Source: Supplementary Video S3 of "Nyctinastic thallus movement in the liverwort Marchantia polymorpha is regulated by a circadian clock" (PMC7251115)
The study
The authors film young gemmalings (small plantlets grown from asexual gemmae) from the side and measure the position and growth angle of their thallus lobes over days, in wild type, in mutants, and after changes to auxin level, transport or response.

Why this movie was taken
It is one of a set comparing doses of the auxin indole 3-acetic acid (IAA). A wild-type gemmaling was first grown on standard medium, then moved to medium with 10 nM IAA for one day in 12 h light/12 h dark, then kept in continuous light at 20 °C. The plate stands vertically. Single panel, greyscale, no fluorescent marker: the plant is the dark shape on a pale background. No clock or scale bar; the frame interval is not stated for this movie (another movie in the paper uses one frame per hour).

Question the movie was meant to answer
How do the position and growth angle of the thallus lobes behave over time on a low dose of IAA?

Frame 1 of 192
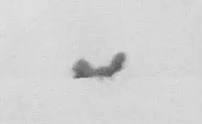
The plant is a young Marchantia gemmaling, which normally grows from two notches at opposite ends of the gemma. In each notch, an apical cell and its neighbours supply cells to a flattened lobe, which lengthens and widens as those cells divide and expand. The ventral side makes rhizoids that anchor and feed the plant, while the dorsal side photosynthesises. If one face of a lobe expands faster than the other, the lobe bends: faster ventral growth lifts it and faster dorsal growth lowers it. From other work, the notches are sites of auxin synthesis, and auxin acts through TIR1, Aux/IAA and ARF proteins on growth and dorsoventral patterning. Adding 10 nM IAA, if the file assignment is right, asks whether a small extra dose shifts that balance.

Both lobes are already established and joined by a thin central region lying along the medium. One rises steeply to a rounded tip, so its ventral side has probably outgrown its dorsal side. The other is a lower, broader mound, perhaps because it is turned partly toward the camera. Faint material beneath the centre may be rhizoids entering the agar. The plant has presumably already had its day on IAA, so this single frame cannot separate the hormone's effect from ordinary development.

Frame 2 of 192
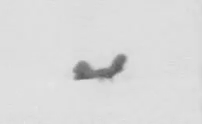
The gemmaling shows no measurable growth or bending over this single interval: both lobes keep their shape, and the steep lobe holds its angle to the central region. The whole plant sits slightly lower, with both lobes and the centre displaced together, so this is probably the plate or camera settling. Differential expansion would instead move a lobe tip relative to its base.

That stillness fits how a lobe turns. Its angle changes as many dorsal and ventral cells slowly and irreversibly enlarge behind the notch, so one frame step, perhaps about an hour, is probably too short to show it. It says nothing yet about whether 10 nM IAA has altered that balance.

The faint tufts under the centre persist and move with the plant, which makes it somewhat more likely that they are rhizoids attached to its ventral side.

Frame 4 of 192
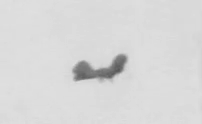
The lower corner of the broad lobe may be starting to expand or tip. It sinks a little in each of the two frame steps and reaches slightly outward, so the lobe's underside slopes more steeply away from the centre. The centre and its rhizoid-like tufts hold almost the same positions, so unlike the earlier whole-plant shift, this looks local to one lobe.

Cells enlarging along that margin would push the edge outward. If the dorsal side there expanded slightly faster than the ventral side, the edge would also tip downward. The small indentation above the corner might be a notch or a gap between overlapping margins, but the side view cannot tell which. The change is close to the resolution limit and a slight twist could also explain it, but its spread over both steps makes image smoothing less likely.

The steep lobe keeps its angle, though its rounded end reaches a hair further out. Slow elongation is possible there, but there is still no clear bending response to assign to 10 nM IAA.

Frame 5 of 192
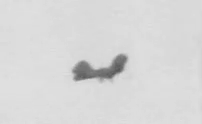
The gemmaling shows no bending over this step. The thin centre and the rhizoid-like tufts keep their positions, and the steep lobe holds its angle, so neither its dorsal nor its ventral side has detectably outgrown the other.

Growth is now just detectable when the steps are added up. Since frame 2 the outer edges of both lobes have crept away from the centre, widening the plant by 2 to 3%, while their inner faces have stayed put. Slow enlargement of cells near the outer ends would do this. The lower corner of the broad lobe sinks no further but keeps the position it reached and edges outward, so it fits the same slow advance. The indentation above the corner persists and looks slightly crisper, so it is probably a real feature of the lobe edge, but the difference is within the image blur and does not show whether it is a notch or overlapping margins.

A response to 10 nM IAA still cannot be judged without a longer run of frames and the mock plant.

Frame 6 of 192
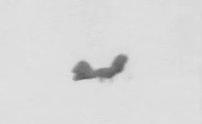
The gemmaling shows no resolved bending over this step. The steep lobe keeps its length and angle, and the centre and its rhizoid-like tufts stay in place, so any difference between dorsal and ventral expansion remains too small to see.

The only local difference is at the outer edge of the broad lobe, where the indentation looks a little deeper and the flap below it reaches very slightly further out. Cells expanding on either side of a notch would produce this, because the apical region stays recessed while its derivatives enlarge and push the flanks forward. Two margins overlapping in side view would look similar. The frame is also rendered more cleanly, which could sharpen an existing gap without any growth.

The indentation's persistence strengthens the case that it is real anatomy, but renewed margin growth needs confirming in later frames. Nothing here can yet be attributed to 10 nM IAA.

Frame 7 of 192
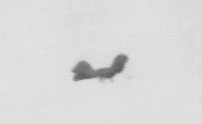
The gemmaling shows no resolved bending over this step. The steep lobe's rounded tip sits at most a hair higher, which is within the blur of its edge, and its angle to the central region is unchanged, so any difference between dorsal and ventral expansion is still too small to detect.

Elongation, by contrast, is adding up. The rounded end of the steep lobe and the outer edge of the broad lobe have both moved steadily outward since frame 2, widening the plant by about 4%, while the centre and the inner faces of the lobes have hardly moved. This fits slow cell enlargement toward the lobe ends. On the broad lobe, the indentation remains but does not deepen, so sharper rendering explains its apparent deepening at frame 6 better than expanding notch flanks. The indentation itself is probably real anatomy, though whether it is a notch or overlapping margins remains open.

Across these first frames the lobes have largely held their posture, giving a baseline for judging later bending but no evidence yet of an effect of 10 nM IAA.

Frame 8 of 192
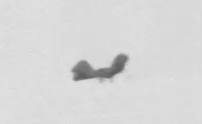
The gemmaling still shows no resolved bending. The steep lobe keeps its angle to the central region, and the rhizoid-like tufts stay under the centre. The tops of both lobes sit a hair higher while the underside stays put, which is the direction expected if cells behind the notches are dividing and enlarging. The steep lobe's tip also edged up in the previous step, so slow elongation is possible, but the shift is still within the edge blur.

The clearest difference is on the broad lobe, where the indentation is now shallower and partly filled by a paler grey, while the flap below has barely moved. Thin marginal tissue spreading or turning into view could do this, but so could image smoothing. This makes the indentation's depth an unreliable measure of growth, and it no longer favours a notch over overlapping margins.

No response to 10 nM IAA can be read from this step.

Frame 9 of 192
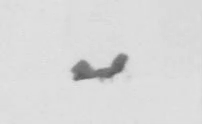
The gemmaling's two lobes may be lifting very slightly together. Both crests sit a hair higher above the unmoved centre than at frame 6, most clearly on the broad lobe, where the gain builds through two successive steps. Ventral cells expanding slightly faster than dorsal ones would lift both lobes, but the shift is close to the edge blur and the steep lobe's angle is not visibly changed.

The broad lobe's upper flank also reaches a little further out, continuing the slow outward creep of both lobe ends, while its lower corner stays almost put. Cells dividing and expanding behind a notch could push the flank outward in this way. The indentation is open again, so its paler filling at frame 8 was probably image smoothing rather than marginal tissue spreading into it. A notch and overlapping margins both remain possible.

The rhizoid-like tufts stay beneath the centre, with no clear lengthening. Nothing here can yet be assigned to 10 nM IAA.

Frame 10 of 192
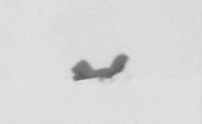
The gemmaling shows no resolved bending over this step. The steep lobe's tip settles back by no more than a hair and keeps its angle to the central region, so any difference between dorsal and ventral expansion is still below what a single step can resolve.

On the broad lobe, the crest and upper flank hold the positions they reached at frame 9. Because they do not fall back, the small gain is probably real rather than image noise. Added up since frame 2, the two lobe ends have moved apart by about 6% while the centre and the inner faces of the lobes have barely shifted, so the gemmaling is already growing slowly, probably by cell enlargement near its ends. The indentation looks slightly deeper again while the flaps above and below stay put. Notch flanks growing forward should carry those flaps outward, so the change more likely comes from how cleanly the edge is rendered.

The rhizoid-like tufts remain under the centre without visible lengthening; they look fainter, probably through smoothing rather than any loss of rhizoids. No effect of 10 nM IAA can be read yet.

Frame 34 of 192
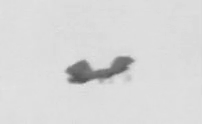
Both lobes keep growing outward while they sink together until about frame 27 and then begin to lift again. The steep lobe moves most. Its base keeps its slope while the once rounded end tips over and extends sideways into a pointed tip, which then regains part of its lost height, leaving the crest slightly lower than before. Dorsal cells in the younger tissue behind the notch probably expand faster than ventral ones during the fall, and the balance then reverses for the lift. A flap broadening or twisting into view could exaggerate the tipping.

The broad lobe's crest dips and returns in step, so a signal shared by the whole plant may set the timing. Its flaps above and below the indentation also spread outward, the lower one slightly downward. The plant widens by about a fifth, at close to the slow pace of the first frames, which fits cells enlarging steadily along the flanks. A similar cleft appears in the other lobe's end, then becomes shallower, so notches and overlapping margins both remain possible.

The centre barely moves. A faint patch beneath the bending lobe becomes more distinct, perhaps new rhizoids. Whether 10 nM IAA promotes this outward bending needs the mock comparison.

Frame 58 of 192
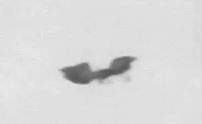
Both lobes complete a full swing while they grow: they lift until about frame 38, sink until about frame 50, and are rising again by frame 58. The broad lobe's outer tip moves most, losing height in the fall and regaining it afterwards; the other lobe's tip follows in step. Ventral-led expansion probably alternates with dorsal-led expansion in both lobes at once, so the bending I described at frame 34 looks like one phase of a recurring movement rather than a lasting shift. One full cycle cannot yet show what paces it.

The broad lobe also changes shape. Its cleft closes first; then its upper outer margin pushes out into a tapered tip, while its inner crest ends slightly lower and the lower flap merges into a rounded underside rising toward that tip. Cells dividing and enlarging near the growing end probably drive the advance, with some twisting of the lobe. A growing apical notch would normally stay recessed between its flanks, so the closure makes overlapping margins the better reading of that cleft, though a notch turned out of view remains possible.

The centre and the probable rhizoids beneath the plant change little, so growth is concentrated in the lobes. Any effect of 10 nM IAA on this movement still needs the mock plant.

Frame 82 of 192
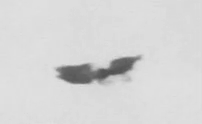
Both lobes finish the lift begun before frame 58, sink from about frame 66 past their starting height to a low near frame 77, and have started to rise again by frame 82, while the broad lobe's underside barely moves. The likely sequence is ventral expansion leading, then dorsal, then ventral again. The previous high came near frame 38, so the alternation now repeats, and its shared timing suggests a common signal. In continuous light a circadian growth rhythm could do this, but two highs are few.

Growth continues beneath this movement. The other lobe's tip lengthens, mostly late, and points more upward even as its crest sinks, so its young end does not simply follow its base. The broad lobe reaches steadily outward and its lower flap extends, leaving two points around a reopened cleft and a nearly level blade. That weakens my frame 58 preference for overlapping margins; a recessed notch turning back into view fits equally well.

The centre and probable rhizoids change little. Whether 10 nM IAA alters the rhythm needs repeated cycles and the mock plant.

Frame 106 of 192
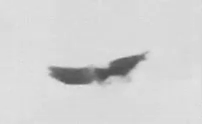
Both lobes repeat their swing, lifting until about frame 89, sinking until about frame 100, and then starting to lift again at their outer tips. Highs near frames 38, 66 and 89 make a recurring alternation of ventral-led and dorsal-led expansion more plausible than separate chance movements. If frames are hourly, the spacing of 23 to 28 frames is roughly daily, as a circadian rhythm would predict, but the interval is not stated for this movie.

Outward growth continues throughout. The broad lobe advances most after frame 90, its cleft persisting between two points, which further favours a recessed notch. Its raised inner corner sinks and the gap to the centre fills with paler, probably thinner tissue, so the lobe is flattening as its basal margin expands or turns. The other lobe's tip lengthens mainly around frames 94 to 98 while its crest sinks, then shows a small fork, perhaps a notch with its flanks.

The probable rhizoids change little. Whether 10 nM IAA affects the rhythm still needs the mock plant.

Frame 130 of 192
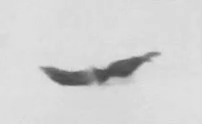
The gemmaling completes another swing: both lobe tips lift until about frames 114 to 118, sink to a low near frame 127, then level off. Falls beginning near frames 38, 66, 89 and now about 116 make a rhythm shared by both lobes convincing. In continuous light an internal clock could be pacing the balance of ventral and dorsal expansion, but the spacing is daily only if frames are roughly hourly.

Net growth continues through the swing, and both lobes advance outward, most clearly after the lift. The plant's outline gains almost no area during that fast advance, so unbending, which carries a raised tip outward, probably supplies much of it, with cells behind the notches enlarging more slowly beneath. The broad lobe becomes concave above as its middle sinks beneath a tapered tip. Its cleft closes, so my frame 106 preference for a notch was too strong; overlapping margins or twisting fit too. The other lobe's upper fork point grows into a thin, nearly level blade, leaving the lower one behind.

Any effect of 10 nM IAA on rhythm or angle still requires the mock plant.

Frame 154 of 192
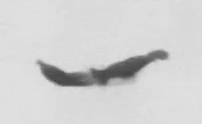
The gemmaling makes a further lift, but the lobes respond less alike. Both rise until about frames 138 to 142, consistent with ventral expansion leading. The broad lobe then nearly holds its height and extends outward, while the other lobe's crest and tip sink modestly until about frame 150 and level off. The turning point comes about 25 frames after the last, matching the earlier spacing, so a clock remains plausible, but it probably acts on each lobe's local growth rather than imposing identical movement. Net upward curvature in the broad lobe suggests ventral growth has gained overall there.

The other lobe's thin blade lengthens and becomes a deeper, rounded end that droops slightly, while the lower fork point shrinks into the underside. Young cells near the growing margin may be widening the blade, or it may be twisting its face toward the camera. Its paleness suggests thinner tissue than the base.

Beneath this lobe, faint material reaching the medium becomes clearer, probably rhizoids from its ventral side, though a surface film is possible. An IAA effect remains unresolved without the mock.

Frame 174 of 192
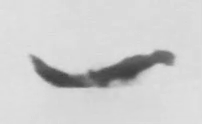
The gemmaling makes another swing, with both lobes lifting until about frame 164, the broad one more. This turn comes roughly 24 frames after the last, so the rhythm now looks fairly regular and an internal clock more plausible, though a daily period still requires roughly hourly frames. The other lobe's crest then sinks slightly, partly because the whole plant settles, while the broad lobe's tip holds its height and pushes outward.

Both lobes advance fastest after the lift. The broad lobe hardly flattens then and the plant's outline keeps gaining area, so unbending can explain only part of its advance; cells behind its growing end are probably enlarging too, on both faces. The other lobe's pale blade lengthens and deepens, its lower corner drooping by frames 171 to 174, consistent with a widening margin or dorsal-led curling. Its ventral bulge grows fuzzier, probably with new rhizoids. The steeper broad lobe and arching blade show each lobe keeps its own net curvature; IAA's part needs the mock.

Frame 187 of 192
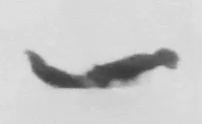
The gemmaling extends both lobes and then begins another lift. Outward growth leads at first, most clearly at the broad lobe's tip; from about frame 178 to 181 the broad lobe's tip and the other lobe's crest rise, and they are still rising at frame 187, while the underside on the medium stays level. Ventral expansion is probably leading again. With falls about 25 frames apart, a clock predicts the next near frames 188 to 190, so this rise fits but its turn is not yet visible.

The other lobe's rounded end deepens: its lower corner drops mainly around frames 178 to 181, then its crest rises without lifting that corner. Such separation favours a widening or twisting blade over the dorsal-led curling I offered at frame 174. Its dorsal base also swells upward, and a shoulder sharpens below the broad lobe's tapered tip. Both could be margins expanding or turning into view.

The fuzzy ventral patch persists without clear rhizoid lengthening. IAA's effect still requires the mock.

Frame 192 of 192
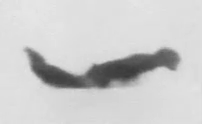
The broad lobe keeps curving upward as the movie ends: its tapered tip rises modestly through frame 192 while its underside stays level on the medium, so ventral expansion probably still leads there. The other lobe's crest almost stops rising, while its rounded end reaches slightly outward and its lower corner sinks a little, as a widening or twisting blade would do. The shared fall expected near frames 188 to 190 is not visible, but only a few frames remain in which to see it. That lobe's levelling may be the start of the turn, and the broad lobe's continued rise may be its own strong net upward curvature hiding one, so this ending neither supports nor weakens a clock.

Over the whole movie, both lobes lengthened while their tips rose and fell together, ending with one steeply upturned and the other gently inclined with a drooping end. Sustained growth and a recurring swing thus occurred in this plant, presumably on 10 nM IAA. The mock plant of the same series swings with the same timing but lifts both lobes into a V, so low IAA may lower the lobes without stopping the rhythm, though one plant per dose cannot prove it.

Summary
The gemmaling builds its two lobes from opposite growing ends. Cells produced near each notch enlarge and lengthen the lobe, and unequal expansion of its dorsal and ventral faces probably bends it. Both lobes grew slowly from the start: their tips moved about 6% apart between frames 2 and 10 while the centre stayed put, and the span nearly tripled by frame 192, though unbending contributed.

The lobes also rose and sank together throughout. Both were low near frames 27, 50, 77, 100, 127, 150 and 178 and high near 38, 66, 89, 116, 140 and 164, a period of about 25 frames. A further lift began after frame 178, and the movie ends too soon to show its turn.

The broad lobe became concave above by frame 130 and ended steeply upturned. The other ended gently inclined, with a deep, drooping blade. The changing clefts could be notches, overlapping margins or twisting, so I could not follow the apical cells themselves.

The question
Partly answered. If the file assignment is right, lobes on 10 nM IAA kept growing and swinging and took no single fixed angle. The steep lobe, roughly 55° from horizontal in frame 1, was inclined about 15° overall by frame 192. The broad lobe went from a low mound to about 25° overall, with a much steeper outer end. These angles are rough, since twisting changes the projection.

The companion movies give a first comparison. By frame 192 the mock plant holds both lobes in a V at roughly 45 to 50°, while the 100 nM plant lies within about 10° of level. The mock swings with the same period and timing as this plant; the 100 nM plant shows no rhythm that stands out clearly. The 10 nM plant therefore sits between them in angle but resembles the mock in rhythm. In other work, added auxin bends the thallus downward with expansion of dorsal epidermal cells, and blocking auxin response gives V-shaped thalli (PMC4447296), so a dose-dependent lowering is plausible. With one plant per dose and different starting postures, it is not proven.

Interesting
First, the lobes swing about every 25 frames in continuous light. The 96-frame wild-type movie of this set is described as 96 hours at one frame per hour; if this one used the same rate, the period is about a day. Circadian control of thallus lobe position in this species has been reported (PMC9546472). I am confident of the recurrence but less so of its cause here: the mock plant's matching phase fits clocks set by the same earlier light/dark cycles, but also a cycling chamber temperature. Shifting the prior light cycle, logging temperature and filming clock mutants would test it.

Second, the two lobes of one plant end with different curvatures despite sharing a medium. Each lobe may set its own auxin response or dorsoventral balance. The divergence is clear, its cause a guess; uneven light, contact with the medium or viewing angle could contribute. Replicates, rotated plants and an auxin reporter in each lobe would help.

Third, outward advance was on average about one and a half times faster while the lobes sank than while they rose, yet the plant's outline gained little or no area in the first four of those falls. Unbending and rotation therefore probably explain much of the burst, and gated expansion is not shown. Tracking surface marks on both faces would separate growth from bending.

